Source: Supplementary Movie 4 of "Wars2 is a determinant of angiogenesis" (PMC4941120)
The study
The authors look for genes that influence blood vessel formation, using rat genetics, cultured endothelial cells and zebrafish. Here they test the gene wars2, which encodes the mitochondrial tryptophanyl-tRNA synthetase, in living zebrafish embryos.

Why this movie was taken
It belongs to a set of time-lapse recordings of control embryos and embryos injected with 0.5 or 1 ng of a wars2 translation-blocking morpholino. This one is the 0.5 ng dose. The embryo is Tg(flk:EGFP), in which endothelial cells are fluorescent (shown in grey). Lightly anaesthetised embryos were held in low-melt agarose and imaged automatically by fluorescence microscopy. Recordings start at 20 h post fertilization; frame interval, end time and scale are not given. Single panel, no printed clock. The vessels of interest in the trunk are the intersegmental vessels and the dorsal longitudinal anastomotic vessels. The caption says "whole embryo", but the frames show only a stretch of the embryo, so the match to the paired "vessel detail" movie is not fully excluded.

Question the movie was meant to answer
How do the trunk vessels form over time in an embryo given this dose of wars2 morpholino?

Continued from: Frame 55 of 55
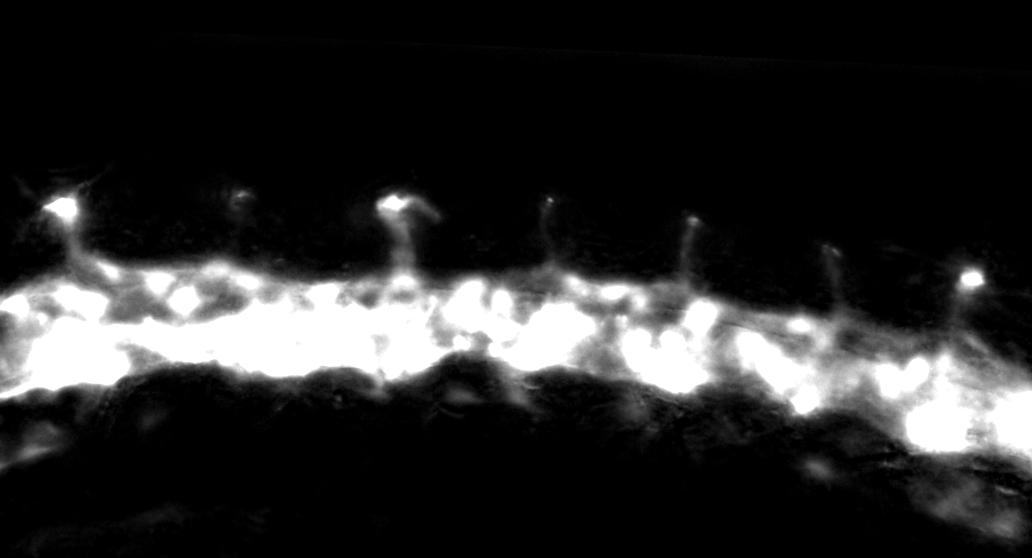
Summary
Trunk vessels form when endothelial cells of the midline cord sort into dorsal aorta and posterior cardinal vein, while VEGF-guided, Notch-limited tip cells climb between somites and, in normal embryos, join dorsally. Times are frame numbers from 20 h post fertilization, because the interval is unknown.

At frame 1 the flk:EGFP cells form one continuous cord with only low dorsal bumps. The first convincing sprout leaves by frame 9, and four are present by frame 13. Others start unevenly until seven are established by about frame 40. A jump in brightness and focus between frames 13 and 14 is probably a recording break.

From about frame 19 the leading tips gain little height and later ones only catch up, all less than halfway to the dorsal edge. Their cell bodies round up on thin stalks, and they extend filopodia, forks and side arms, some later withdrawn. The second sprout fades most by frame 55, and the fourth to sixth also dim.

Meanwhile, cord cells form a row of small dorsal cells above large bright clumps, with dim spaces between. This may be aorta-vein segregation, but neither open lumens nor blood flow is shown, and saturated signal hides much of the cord.

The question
Intersegmental sprouts initiate at roughly regular spacing (frames 9–40), then stall at a shared level, and frame 55 shows seven separate sprouts and no dorsal longitudinal anastomotic vessel. In the paper's control, sprouts are present at frame 1, the first tip reaches the dorsal edge by frame 19, and a nearly continuous dorsal vessel exists by about frame 40. Initiation here is therefore late and dorsal extension fails.

The dose is uncertain. This movie is a detail of the embryo in Movie 6, captioned 1 ng, while Movie 3, captioned 0.5 ng detail, shows the embryo of Movie 5, captioned 1 ng. The captions of Movies 4 and 5 were probably exchanged, so this is more likely the 1 ng embryo. The Movie 3 embryo is milder: its tips climb higher and some are bridged dorsally, as a lower dose would predict.

The result is consistent with a wars2 requirement, and knocking down another mitochondrial tRNA synthetase, fars2, also shortens these vessels (PMC8440837). In the longer Movie 6 the sprouts remain short to frame 71 and several almost disappear, which argues against a brief delay. Single embryos without rescue still cannot exclude general delay or morpholino toxicity.

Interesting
Tip cells keep probing while stalled (frames 26–55). Wars2 loss might spare local protrusion but limit sustained advance, or tips might fail to cross a barrier such as the horizontal myoseptum, which control tips pass. The behaviour is clear; the cause is uncertain. Test with a muscle-boundary marker, mitochondrial or ATP sensors, and wars2 mRNA rescue.

Most stalks stay thin and dim, and several fade, although the first sprout's base recruits a cord cell by frame 54. Too few stalk cells may follow or divide. Confidence is low, since focus could dim stalks. Count cells with an endothelial nuclear reporter in confocal stacks, alongside controls.

Cord cells keep rearranging while sprouts stall (frames 19–55), but sorting may not be normal: the control has a distinct, dimmer ventral strip from early on, whereas here the brightest cells lie ventrally. They could be unseparated venous cells or blood precursors. Confidence is moderate for two layers, low for artery-vein identity. Test with arterial, venous and blood markers, microangiography for lumens, and endothelial-specific wars2 loss.

